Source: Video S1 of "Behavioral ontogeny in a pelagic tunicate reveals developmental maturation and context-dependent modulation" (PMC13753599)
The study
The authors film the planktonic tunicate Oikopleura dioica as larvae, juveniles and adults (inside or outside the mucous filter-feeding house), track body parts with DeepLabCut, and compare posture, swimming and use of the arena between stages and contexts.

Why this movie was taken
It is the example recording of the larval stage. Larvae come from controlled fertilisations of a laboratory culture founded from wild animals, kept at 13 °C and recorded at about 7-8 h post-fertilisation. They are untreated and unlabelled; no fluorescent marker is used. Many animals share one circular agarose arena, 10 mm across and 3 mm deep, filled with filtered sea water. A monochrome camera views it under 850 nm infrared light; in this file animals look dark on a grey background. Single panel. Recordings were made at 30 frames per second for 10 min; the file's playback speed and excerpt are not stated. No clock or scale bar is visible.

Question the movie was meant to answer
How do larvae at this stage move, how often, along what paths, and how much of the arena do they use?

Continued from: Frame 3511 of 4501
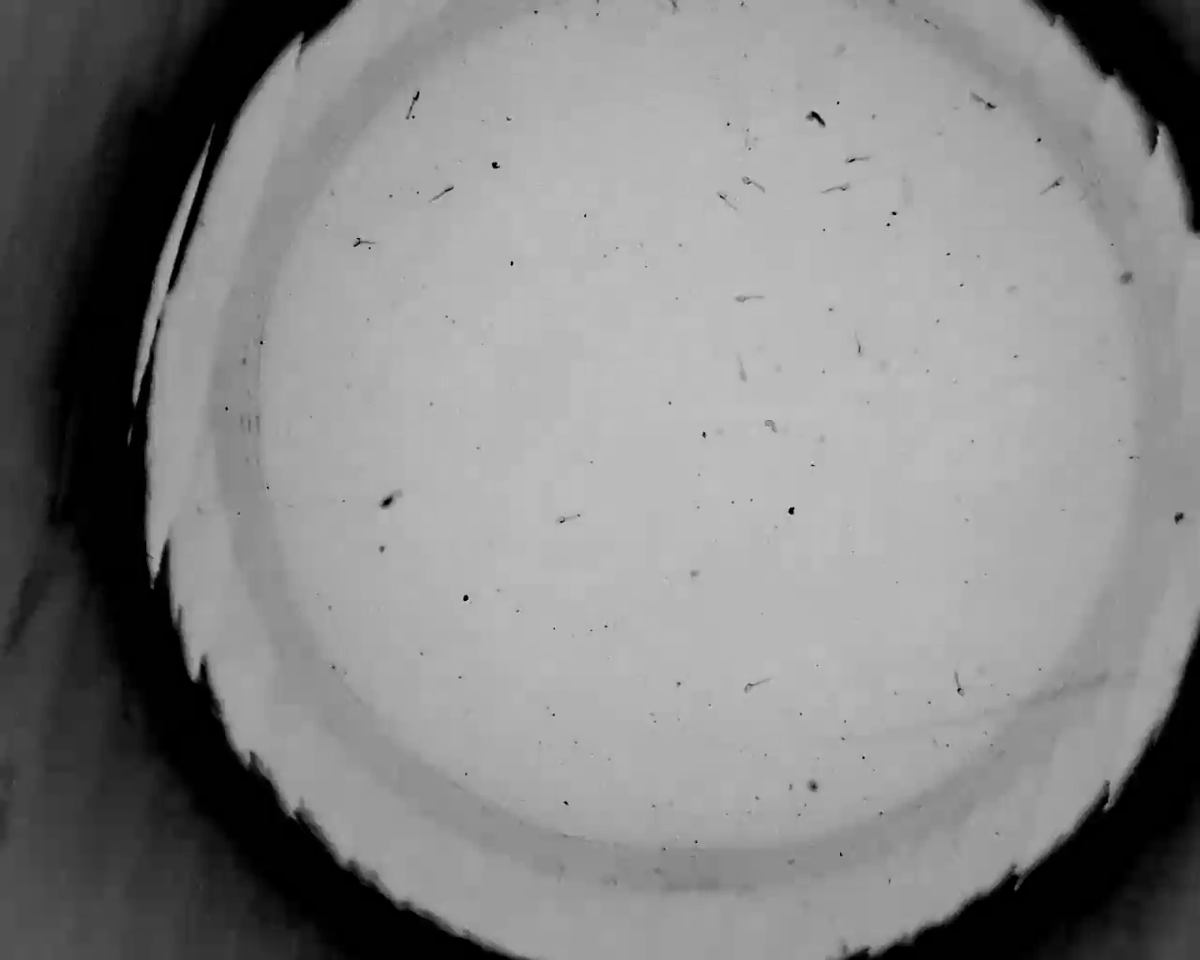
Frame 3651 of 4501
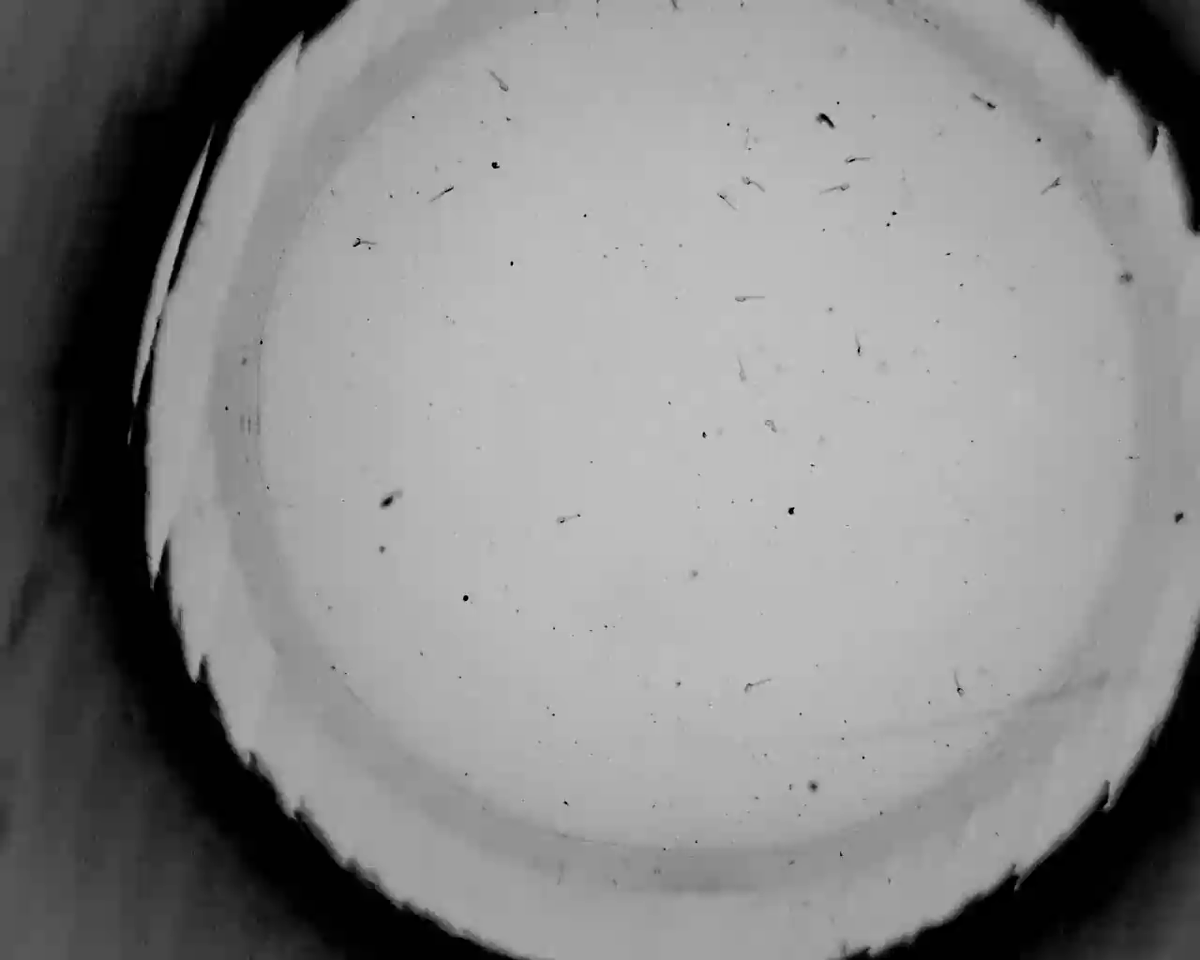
Motor output stays sparse, with only one larva firing a clear bout while the rest of the group holds position and trunk-tail angle. The upper-left larva stays in place for more than 60 frames, then starts upward with its body curved. Within about 25 frames it sweeps over an arc of roughly four body lengths, ends about three lengths to the side with its trunk pointing down and rightward, and holds that pose for the last 50. The early bend fits a one-sided tail contraction starting the turn before alternating strokes drive the larva on, although the beats are not resolved.

This larva last swam more than 600 frames ago, among the longest rests in the group and in line with its own previous ones. Its nearest neighbours do not respond, which again favours its own motor circuit. One bout in 140 frames is fewer than the group's average of about four, but with each larva resting for hundreds of frames on an unrelated rhythm, such a gap can arise by chance and needs no shared quiet state. The compact dark body creeps evenly rightward past still larvae, still fitting drift.

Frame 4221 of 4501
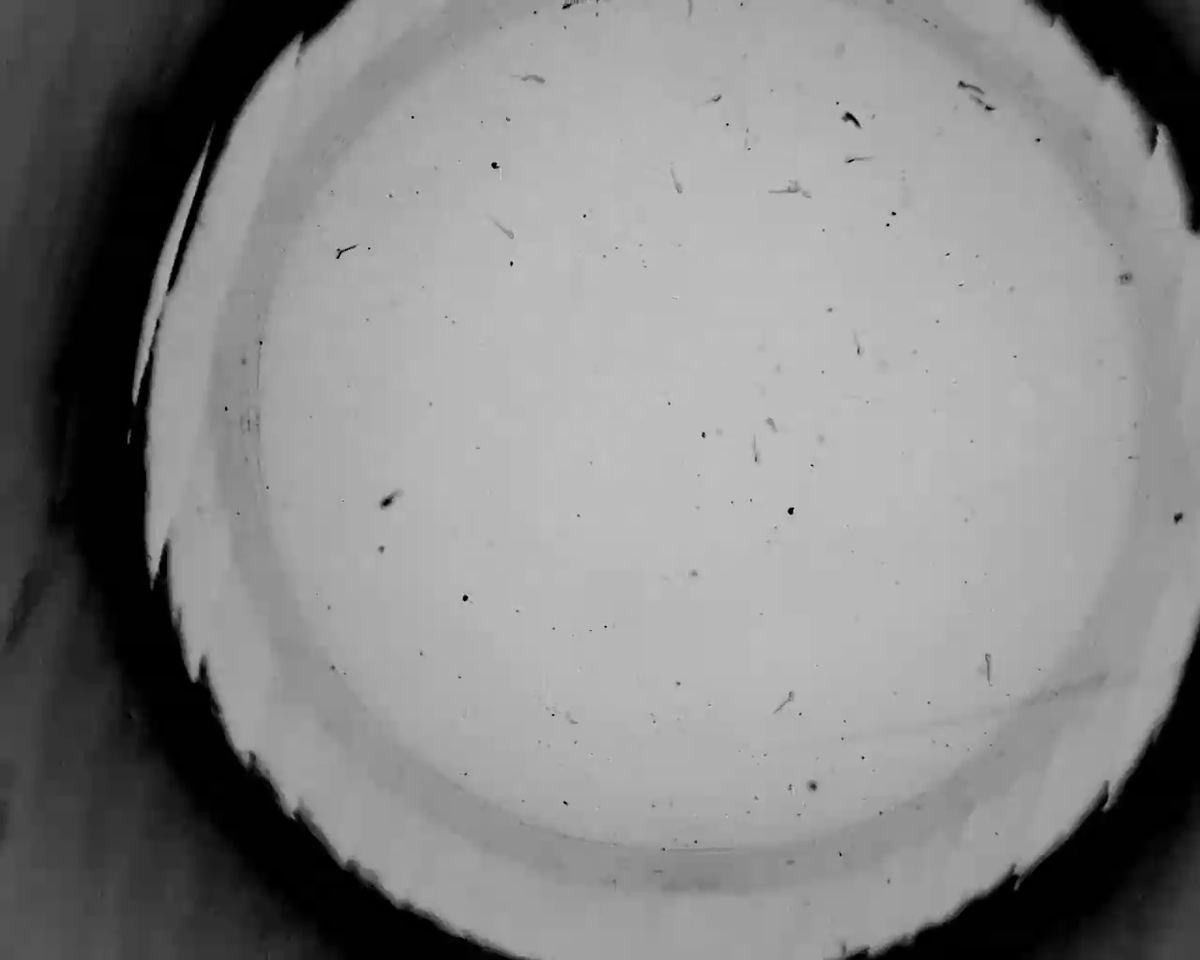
Motor output picks up again, and most larvae fire at least one bout between long rests. The larva resting left of centre swims about six body lengths early on into the lower, slightly left part of the arena, where intermediate positions confirm it is the same animal. So larvae can reach the edge of the little-used lower left. Later starts are staggered: the left-hand larva rests about 200 frames before a half-length shift, the lower-right larva about 350 before another tight loop, and the uppermost left one stirs only at the very end. An upper-right larva swims about four lengths to lie beside the one near the wall, some 530 frames after its last bout. Its rests began near 380 frames and have grown steadily, and other larvae with known rhythms have slowed too.

Two central larvae overlap for about 480 frames before one lies clear, a rest no longer than those of larvae lying alone, while another overlapping pair parts sooner. Overlap therefore need not trigger a bout, though contact is uncertain because depths may differ. The compact dark body glides evenly rightward about one length, still fitting drift.

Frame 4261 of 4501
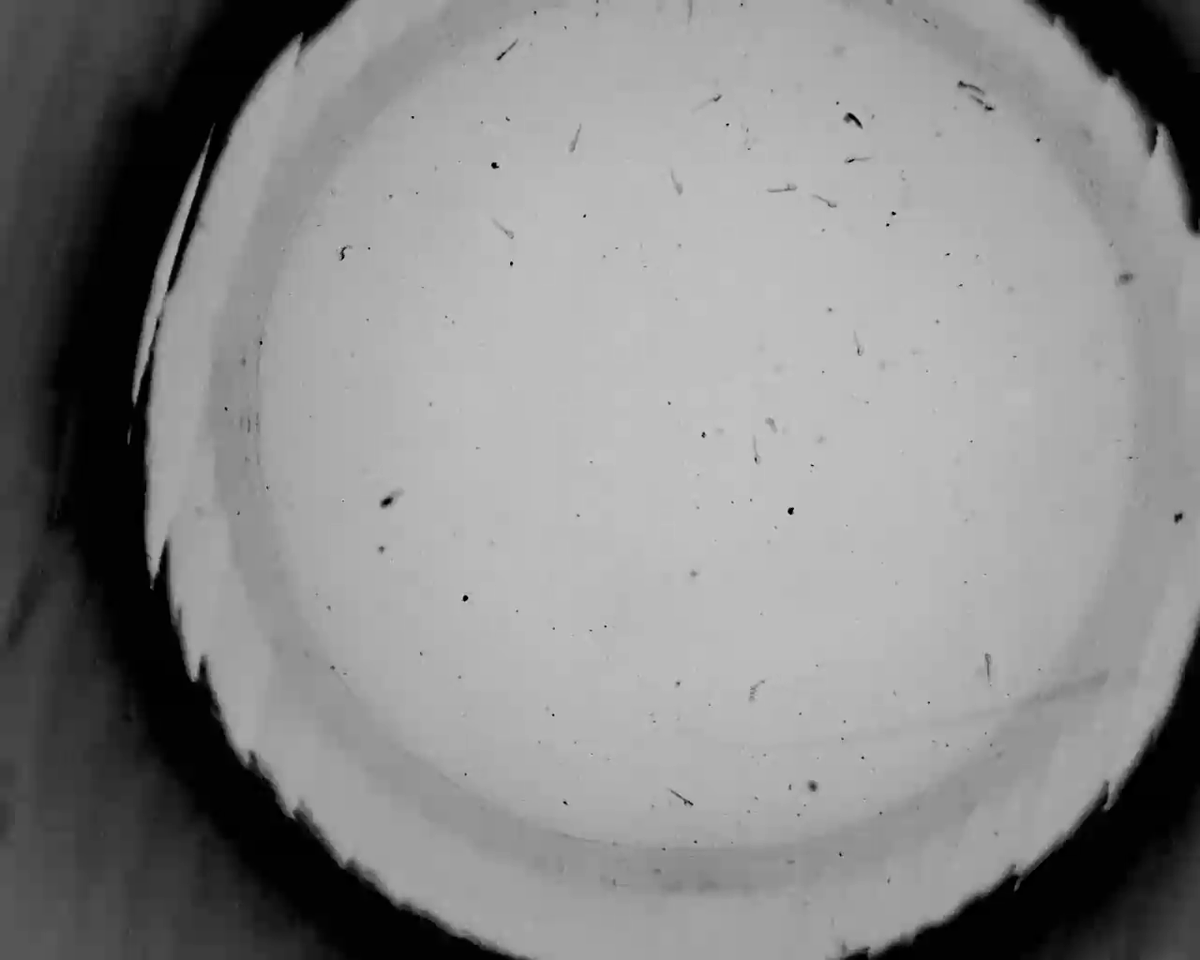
Several bouts start close together, and their shapes differ sharply. The lower-centre larva rests at first, then curls and swims a tight half-circle of about two body lengths in some 25 frames, ending only one to two lengths from its start and facing nearly the other way. Midway its tail shows several parallel bands, probably successive stroke positions merged in one frame, as in earlier bouts.

The larva to its left is already under way, faint and zigzagged. It swims about five or six body lengths toward the lower wall in under 30 frames, nearly straight, then sharpens and holds. The same motor pattern can thus yield looping or travel, perhaps through how evenly the two sides of the tail are driven or how the trunk is angled to it.

The left-hand larva curls late with little travel. One of the overlapping upper-central pair moves off while the other stays. Of two upper-left larvae, one swims right and down about three lengths while another enters along the upper wall and stops near the place just left. The upper-right pair and lower-right larva stay still. The bouts known from earlier rhythms come roughly 400 to 560 frames after each animal's last, so they remain individually timed.

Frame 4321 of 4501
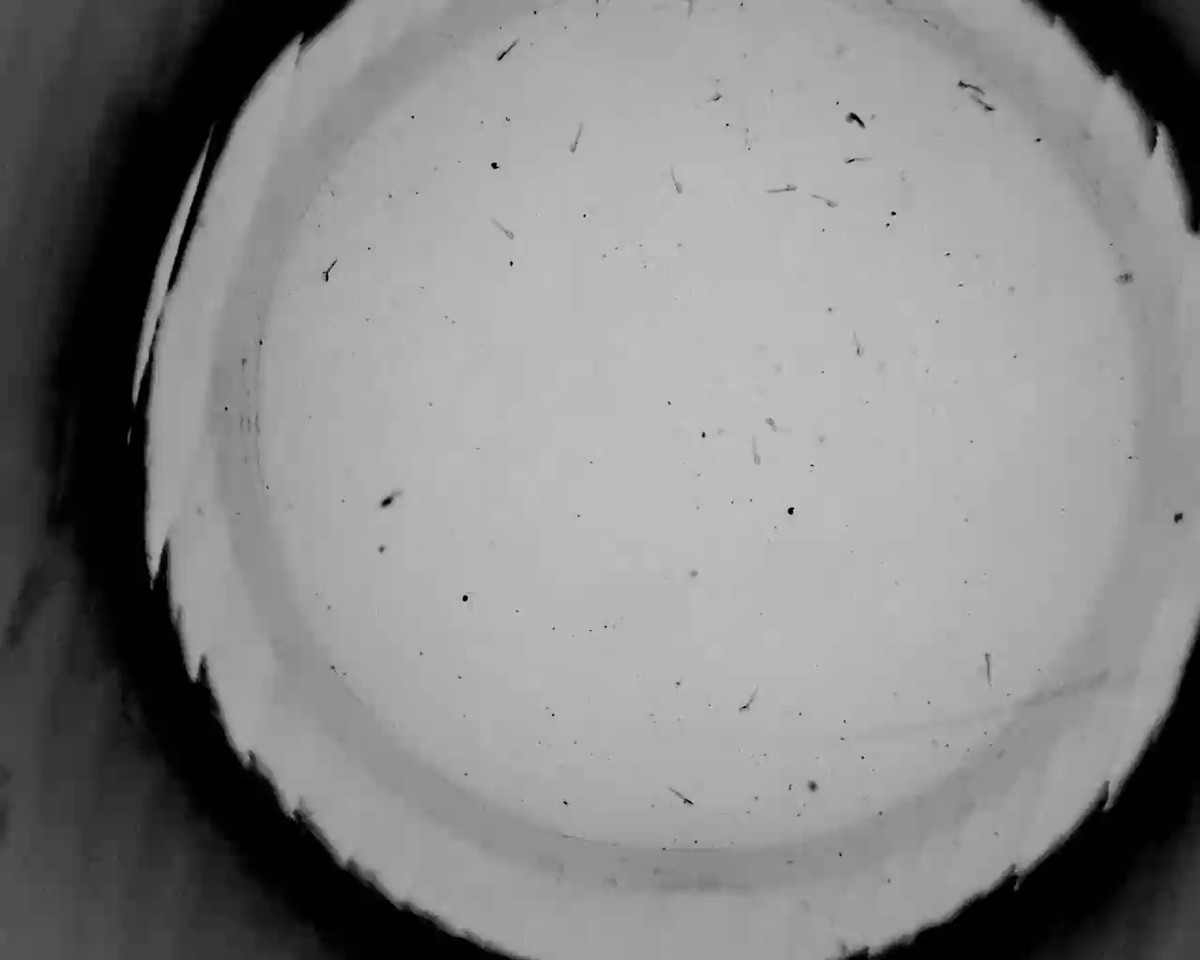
The bouts under way at the end of the last interval have stopped, and the group returns to rest. The left-hand larva goes from tightly curled to a nearly straight tail angled sharply from its trunk within 10 frames, shifting less than a body length, then keeps that pose for the next 50. The curl I described as not travelling was therefore probably part of a very short bout. The lower-centre larva likewise loses its banded tail, settles slightly down and leftward in the same 10 frames, and stays there with a sharp outline. Both fit tail-muscle trains that end abruptly, leaving a posture that may be held passively.

The larva at the top centre shortens gradually in view with little travel, which fits slow tilting more than swimming, though weak flexing could contribute. The other larvae, including the swimmer now near the lower wall and the upper-right pair, stay put. The compact dark body barely creeps.

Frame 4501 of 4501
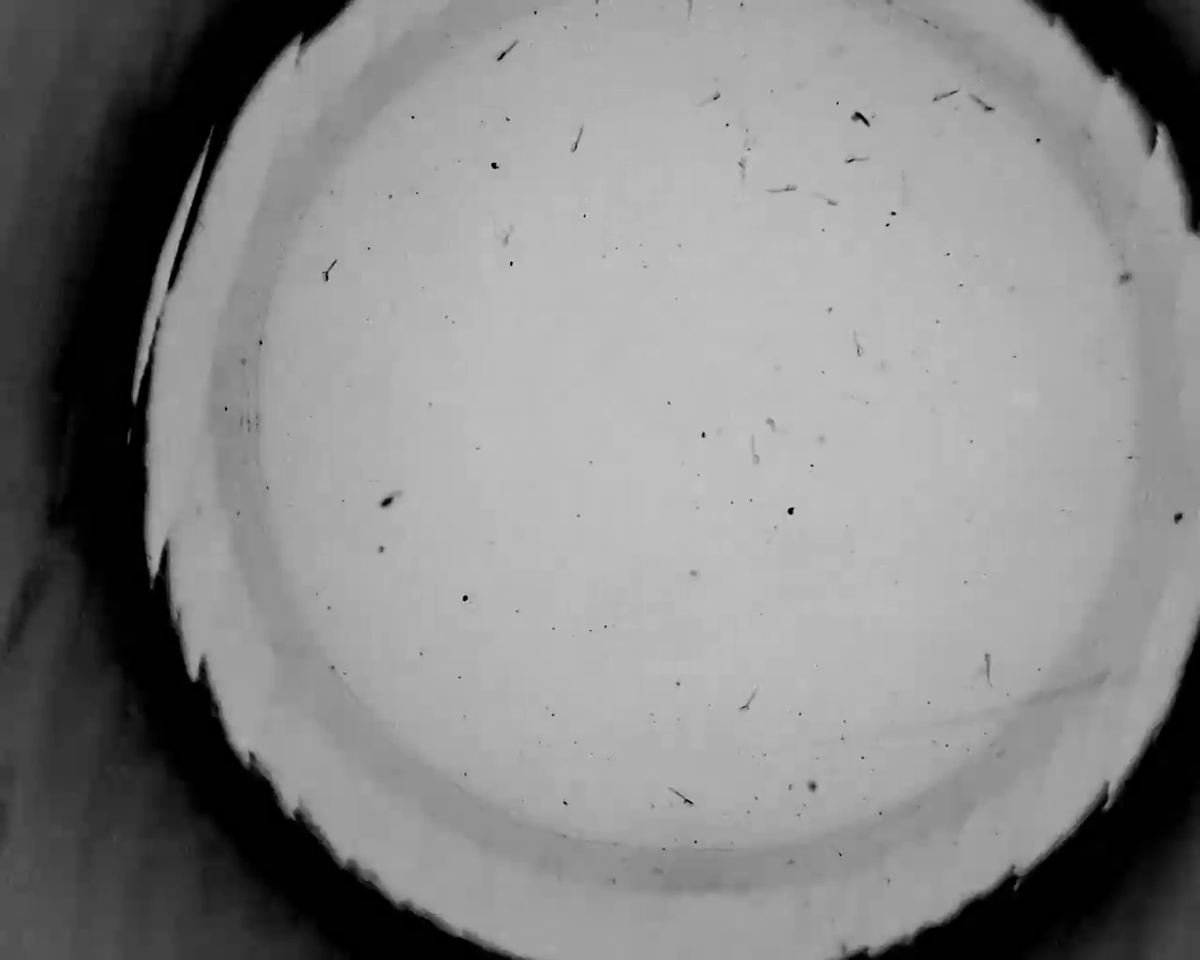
Motor output rises again late in the interval: the first 100 or so frames show no clear bout, then a few larvae fire. The upper-central larva leaves its resting place downward, swings right, then turns upward, a U-shaped course of about six body lengths in some 55 frames that leaves it blurred only about two lengths from its start. It has probably changed depth. The larva that joined the upper-right pair contracts into a compact shape, then stretches out about a body length leftward, again roughly 530 frames after its last bout; its partner stays put. An upper-left larva blurs and reorients only near the end, possibly mid-stroke.

The top-centre larva lengthens again without travelling, which supports slow tilting. Most others, including the lower larvae, hold their poses, and the compact dark body barely creeps.

Overall, each larva that can be followed alternates brief bouts with long rests at its own nearly regular interval, and those intervals lengthen through the movie. Bouts are often curved, from wide arcs to small circles, so net moves understate the swimming, and the lower left stays little used.

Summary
Each larva swims by alternately contracting the muscle rows beside its notochord. Larvae of this species beat the tail intermittently from hatching (PMC7921577), and here the driving circuit is inferred from movement. Output is intermittent but not random within an animal. In at least five individually followed larvae, brief bouts recur at a nearly regular interval, from about 340 to 640 frames depending on the larva, with the trunk-tail angle held between them. If playback is real time, 4501 frames span about 150 s and these intervals are about 11 to 21 s.

Larvae were active from the start, with about a dozen bouts before frame 291, and bouts continued at about three per 100 frames across the group. Short lulls (991-1021, 3481-3511, 3511-3651) and chance groupings (2281-2297, 4217-4257) are what independent rhythms of different period would give. Neighbours seldom respond to one another. C-shaped curls open several bouts, and banded tails, probably merged strokes, appear in early and late ones. A compact dark body and a few fainter ones glide evenly, probably in slowly circulating water.

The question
The movie answers much of this. Larvae move in bouts of about 25-40 frames, then rest for hundreds. One upper-right larva fired at about 257, 641, 1057, 1481, 1929, 2409, 2905, 3409 and 3937. Most bouts carry a larva one to four body lengths, some five or six (2065, 3137, 4221). Paths are often curved: wide arcs (1257, 1329), U-turns (4425-4481) and full circles about a body length across (2401-2433), so net displacement understates swimming. One larva turned the same way in bout after bout and travelled most of the way round a large loop through the central arena (609-3161). The group shows no common direction. Larvae occupy mostly the upper and central arena, with a few in the lower right and lower centre; the lower left stays nearly empty. Beat frequency, depth and absolute timing are not measurable here, and identities in the crowded upper centre remain uncertain.

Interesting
1. Each larva seems to carry its own slow pacemaker, and it slows: the upper-right larva's interval grew from 384 to 528 frames, a left-hand larva's from 336 to 400. In ascidian larvae, the trunk-tail junction autonomously makes tail-beating bursts about every 20 s, and a pair of motor neurons sets that rhythm, its intervals later lengthening (PMC9880257). A similar source is a guess here. Maturation, temperature change or recovery from handling could cause the slowing. Confidence in the rhythm is high, in its source low. Calcium imaging of the caudal ganglion, at fixed temperature, would test it.

2. Larvae often curve the same way through several bouts, yet the two lower-right larvae curved one way early and looped tightly the other way from about 2217-2361. A held tail bend acting as a rudder, with the animal rolling over between bouts, would explain both. Confidence is moderate, because depth and roll are unseen. Two-angle high-speed filming would test it.

3. Contact seems a weak trigger at this age. Two left-hand larvae lay crossed for over 500 frames (2849-3377), and each fired at its usual interval. Larvae that hardly moved, such as one beside the upper-right wall, may be resting, stuck or damaged. Confidence is moderate, as depths are unknown. Controlled touches at successive ages would test it.

